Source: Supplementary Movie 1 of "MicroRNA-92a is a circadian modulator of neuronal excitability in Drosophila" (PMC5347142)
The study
The authors change the level of the microRNA mir-92a in the PDF pacemaker neurons of the adult fly brain, up by overexpression or down with a sponge, and test whether this alters neuronal excitability, using voltage and calcium sensors, neuron morphology and behaviour.

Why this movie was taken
It shows the raw signal of the voltage-imaging assay. A dissected brain is pinned in a chamber of saline. PDF neurons express ArcLight (PDF-GAL4;UAS-ArcLight), a fluorescent sensor that dims when the membrane depolarizes; the caption says the cell bodies are l-LNvs. It does not say whether this brain also carries a mir-92a manipulation. In the assay, saline with high potassium (85 mM KCl) is perfused at 60 s and washed out from 115 s, at ZT6–8 (6–8 h after lights-on). Single grayscale widefield view, 60x water objective, about 2 frames per second (500 ms exposure); no clock or scale bar.

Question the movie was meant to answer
Does ArcLight fluorescence in the cell bodies change over the recording with high KCl, and if so when and how?

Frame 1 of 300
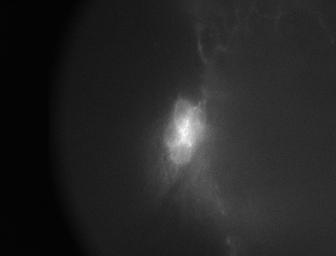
The large ventral lateral neurons (l-LNvs) are pacemaker cells, normally about four per hemisphere, that combine a molecular clock with electrical activity. They release the neuropeptide PDF, respond to light and promote arousal. Electrophysiology has shown that they fire spontaneously and are more depolarized and active by day than at night. Their resting potential depends largely on potassium leaving through open channels, so raising external potassium to 85 mM should collapse that gradient and depolarize the membrane directly, with voltage-gated channels shaping the response. ArcLight reports this through a membrane voltage-sensing domain coupled to a pHluorin, which dims on depolarization. The study asks whether mir-92a sets how strongly these neurons respond.

The neurons are now at baseline in normal saline, about a minute before the KCl. Several tightly packed somata form one ArcLight-bright cluster, brightest where membranes of neighbouring cells probably overlap in depth. Thin neurites leave the cluster, and fainter fibres farther off are probably part of the PDF arbor. The somata look intact, but one frame gives no absolute voltage, because brightness also depends on expression and focus. Each 500 ms exposure averages over individual spikes, so the assay will follow slow, sustained shifts in potential.

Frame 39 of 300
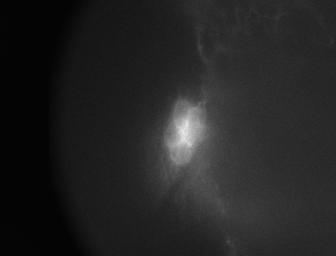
The l-LNvs appear to hold a roughly steady average potential through these first 19 seconds or so, as expected while they still sit in normal saline. Their ArcLight signal above background eases down by only about 5%, gradually and in every soma. That is too weak to call depolarization, and photobleaching under continuous illumination could explain it. A small part could be biological, because l-LNvs respond to short-wavelength light by depolarizing for tens of seconds (PMC10235467), and the light that excites ArcLight may act on them in the same way. Spontaneous firing may well be going on, since the long exposures would blur it into this average.

The somata can be told apart as rounded cells, probably about four, with ArcLight along their margins and brightest where they abut. That fits a sensor sitting largely in the plasma membrane, and supports the earlier idea that the bright core is overlapping membranes from neighbouring cells. Their edge contrast drops slightly, so focus is probably already drifting a little. The somata neither swell nor move apart, so the cells themselves look stable. Any slow decline here matters later, because the KCl response must exceed it.

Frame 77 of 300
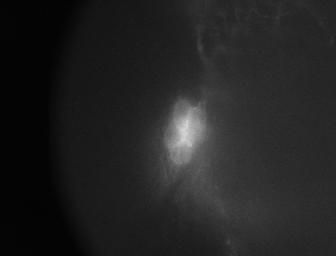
The l-LNvs still show no clear change in average membrane potential at about 38 s, as expected more than 20 s before the KCl is due. The cluster's ArcLight signal keeps slipping down slowly, most noticeably in the bright core where the cells abut, with no step and no single soma breaking away from its neighbours. Bleaching under continuous illumination probably explains much of this. The soma margins also soften as the dimming goes on, so a small focal drift is probably spreading the membrane signal over the cell faces. A slow, shared depolarization would look similar and cannot be excluded by eye.

The somata keep their shapes and contacts, and the neurite leaving the cluster stays in place, so nothing suggests swelling or damage to the cells. The baseline is therefore gently sloping rather than flat. A KCl-evoked depolarization should stand out as a drop steeper than this slope, and recovery after washout would help separate it from bleaching.

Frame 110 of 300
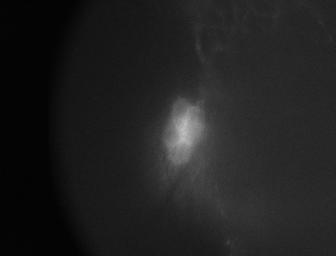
The l-LNvs may be starting to depolarize, because their ArcLight signal now leaves its slow baseline. After slipping by about a quarter of a percent per second and gradually slowing, the signal bends downward at about 42 s and falls roughly three times faster, then steepens again near 53 s. By 55 s the somata have lost about 13% of what they had at 38 s. All the somata bend together to within about 3 s. Bleaching under constant light slows with time, so by itself it should not produce this acceleration.

The bend comes about 18 s before the nominal KCl switch, so it cannot simply be assigned to potassium. The frame timing is only approximate, and the saline could have reached the brain earlier than the nominal time. The cluster and the fibres above it also begin to shift at the same moment, which points to a change in flow or in the tissue itself. The distant PDF fibres and the surrounding haze dim along with the somata, as they would if the whole PDF network depolarized, or if the tissue tilted or left focus. The borders between somata lose contrast too, so focus contributes. The cells keep their shapes and contacts, which suggests that they are intact as the change begins.

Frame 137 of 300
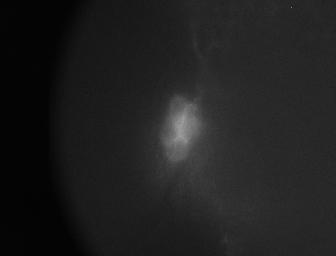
The l-LNvs are probably depolarizing strongly as high potassium reaches them, because their ArcLight signal now falls at its fastest. Over these 13 s or so, to about 68 s, the somata lose nearly a quarter of their remaining signal. The fall is steepest just before 60 s, at a little over 2% per second, roughly eight to ten times the early baseline rate, and it is already slackening by the end. A fall over many seconds, rather than a jump, would fit saline exchanging in the chamber and potassium then passing the glial barrier to the neurons. It began before the nominal 60 s switch, however, so the timing supports KCl without proving it.

Defocus cannot supply most of this loss. Blur would spread light into a wider, softer cluster, whereas here the cluster and the glow around it dim together while its outline stays the same size and the borders between somata become slightly crisper. Tissue beyond the cluster keeps its brightness far better, so failing illumination is not the cause. One soma at the edge of the cluster dims somewhat more slowly than the others, though overlapping light makes that hard to read as a difference in voltage.

The brain also moves during this fall. The cluster shifts by about a twentieth of its length, the fibres above it shift farther and the tract below less, so the tissue deforms. Flow may be pushing it, or potassium may be making the tissue swell or contract. The somata do not visibly swell.

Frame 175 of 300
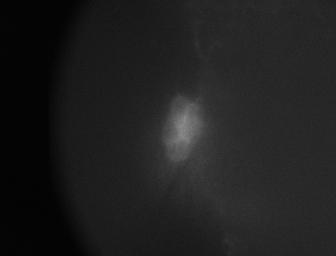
The l-LNvs are probably being held depolarized in high potassium, about 27 s after the nominal switch. Their ArcLight signal keeps falling but decelerates steadily, from well over 1% per second near 68 s to a few tenths of a percent by about 85 s, and comes close to a plateau without a rebound. A slight dip at about 81 s and rise at about 86 s affect the whole field, cell-free areas included, so they are illumination or display changes and not voltage. With 85 mM potassium outside, the potassium equilibrium potential should sit only modestly below zero, so open potassium channels can no longer pull the membrane back to rest. Sustained depolarization would probably also inactivate sodium channels and silence spiking, but this recording cannot show that.

The somata now stand about a third below the level that the slope before 42 s would predict. In HEK cells ArcLight loses about 30–40% for a full 100 mV depolarization (PMC4242678), and these neurons probably shift by less, so acidification or the tissue movement may add to the loss. The somata end this interval with their borders a little crisper, which argues against defocus as the main cause. The cluster has stopped moving in its first direction and begins a slow drift back along the other axis. The cells keep their shapes and contacts without clear swelling, so cell damage seems unlikely to explain the dimming.

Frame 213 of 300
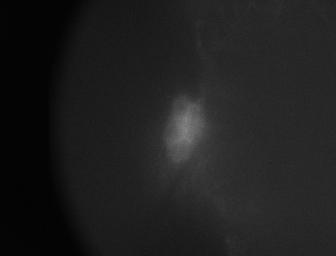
The l-LNvs are probably still held depolarized, now about 46 s into the nominal KCl window and some 9 s before washout. Once whole-field brightness changes are set aside, their ArcLight signal sinks only about 5% between about 87 and 106 s, a fraction of the rate during the steep fall, with no rebound and no soma departing from the rest. That is the shape expected of a membrane that has settled near its new, much less negative potassium equilibrium while the sensor keeps bleaching slowly. Because the bath imposes that potential, the cells could not easily repolarize even if their voltage-gated channels inactivated. The slow rate is back near the baseline rate, so this interval alone could be bleaching, and it is the fast fall before it that suggests a change of state.

ArcLight's pHluorin is also pH-sensitive. In Drosophila motor terminals, activity lets calcium in and acidifies the cytoplasm, with recovery taking about 10 s (PMC4282566), and a similar acidification could add to the dimming here.

The borders between somata lose a little contrast, so focus is still drifting. The cluster keeps creeping back steadily along one axis, long after the fast shift ended. The cells keep their contacts without clear swelling, and a return of signal after washout remains the useful test.

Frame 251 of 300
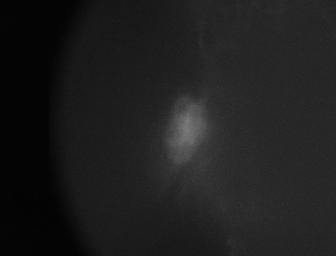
The l-LNvs show no clear repolarization by about 125 s, roughly 10 s after washout should have begun. Their ArcLight signal slips by only about 3% in all somata together, with no change of direction around 115 s. At the very end the picture dims by a further 3% or so in one step, but cell-free areas dim equally, so that is not a change in voltage. The missing rebound does not yet rule out a voltage response. Fresh saline must replace the bath, and potassium must then leave the narrow spaces around the neurons, behind the glial barrier. Only then can outward potassium current and the sodium-potassium pump pull the membrane back toward rest. Continued bleaching could also hide a small early recovery, and any lingering acidification would keep the sensor dim.

The earlier steep fall still needs more than bleaching to explain it, but without a rebound nothing yet shows that it was reversible, as a voltage change should be. The cluster goes on drifting slowly and has not returned to its starting place. The cells keep their contacts and overall shape without evident swelling, which argues against gross damage from the high-potassium saline.

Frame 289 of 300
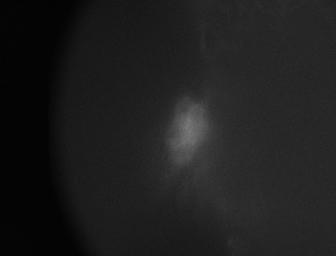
The l-LNvs still show no visible repolarization at about 144 s, nearly 30 s after the nominal washout. Their ArcLight signal stays low in all somata together, but its decline almost stops, losing only about 1% over these 19 s. If the bath has exchanged, the restored potassium gradient should be pulling the membrane back toward rest, so slow clearance from behind the glial barrier now has to be quite prolonged to explain the missing rebound. The slowing itself has two readings. Bleaching may simply be running out, or a slow, partial repolarization may be brightening the sensor about as fast as bleaching dims it. The recording cannot separate them, and lingering acidification could also hold the signal down.

The case for depolarization therefore rests on the steep fall around the expected arrival of potassium, which bleaching alone does not explain, and not on any recovery. Because that fall began before the nominal switch and coincided with tissue movement, a saline-only recording with the same flow would be needed to confirm it. The somata remain in contact without evident swelling, so gross damage is unlikely.

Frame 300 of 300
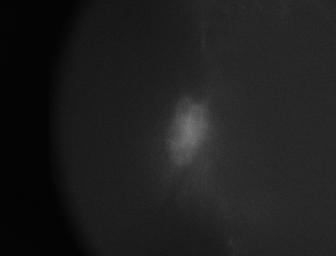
The l-LNvs end the recording at about 150 s without visible repolarization, some 35 s after the nominal washout. Over these last 5 s or so their ArcLight signal holds level in all somata together, varying little more than from frame to frame. Bleaching that has run down would look like this, and so would a membrane still held depolarized by trapped potassium or a slow recovery balanced by bleaching.

Across the whole movie, then, the somata dim together in three phases: a slow baseline fade to about 42 s, a steep fall to about 85 s that is fastest near 60 s, and a long, flattening low level without a rebound. They finish at a little under half their starting signal. The steep fall is what depolarization by 85 mM potassium should produce, and neither bleaching nor defocus alone accounts for it. Its early start and the tissue movement that accompanies it still leave the cause unproven. The cells finish in contact and without evident swelling. This recording also cannot say how mir-92a sets excitability, which needs corrected traces compared between genotypes.

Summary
The l-LNvs are PDF-releasing pacemaker neurons whose resting potential depends largely on outward potassium current. Saline with 85 mM KCl should collapse that gradient and hold them depolarized, which ArcLight would report as dimming. The movie shows about four packed somata losing signal together in three phases. From 0 to about 42 s the signal fades slowly, by about 10%, probably mostly from bleaching. It then bends downward at about 42 s, steepens again near 53 s, falls fastest just before 60 s at a little over 2% per second, and nearly levels off by about 85 s at roughly half the starting value. From 87 s it sinks only slowly, with no change of direction at the nominal washout (115 s), and it is almost flat by 150 s at about 46%. The tissue begins to move at the same moment as the first bend and deforms slightly, so part of the loss may come from mechanics. Slow potassium clearance, lingering acidification or bleaching could each hide a recovery. The somata stay in contact without evident swelling, so gross damage is unlikely to explain the loss.

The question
Yes for a change, partly for its cause. ArcLight fluorescence falls to a little under half in the somata. Most of that fall is a distinct steep phase between about 42 and 85 s (compare frames 77, 110, 137 and 175), well separated from the slow fades before and after it. Bleaching under constant light should not accelerate roughly eight- to tenfold, and defocus would widen the cluster, which keeps its size while total light from the cluster and its glow falls. The direction and the time of fastest fall fit KCl-evoked depolarization. Three things keep this from being proof. The fall starts about 18 s before the nominal switch, although the frame clock is only approximate. The brain moves as it starts. No rebound follows washout. The size is also uncertain: the somata sit about a third below the extrapolated baseline, close to ArcLight's response to a full 100 mV in HEK cells (PMC4242678), more than these neurons would probably shift, so another source of dimming is likely. A saline-only recording with the same flow would settle much of this.

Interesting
First, the tissue moves in two steps. From about 42 to 68 s the cluster shifts by about a twentieth of its length, with fibres on one side moving farther and the tract on the other side less. It then drifts slowly back along one axis, passes its starting level there at about 110 s, and is still displaced in frame 300. Flow is likely, but potassium-driven swelling or contraction of the tissue is possible. I am sure of the movement, not its cause. Switching between two normal salines, or labelling glia, would test this.

Second, the distant fibres, probably PDF neurites, lose about half their contrast in the same window as the somata and then stay faint without recovering. A network-wide voltage change or tilt out of focus could each do this, and confidence in either is low. Volumetric imaging with a voltage-insensitive membrane marker could separate them.

Third, the somata bend downward within about 3 s of each other, though one at the edge of the cluster falls somewhat more slowly through the steep phase. A common bath probably explains the synchrony, and slower potassium access could explain the laggard. Confidence is low, because overlapping light mixes the cells. Confocal recording of single somata would test it.

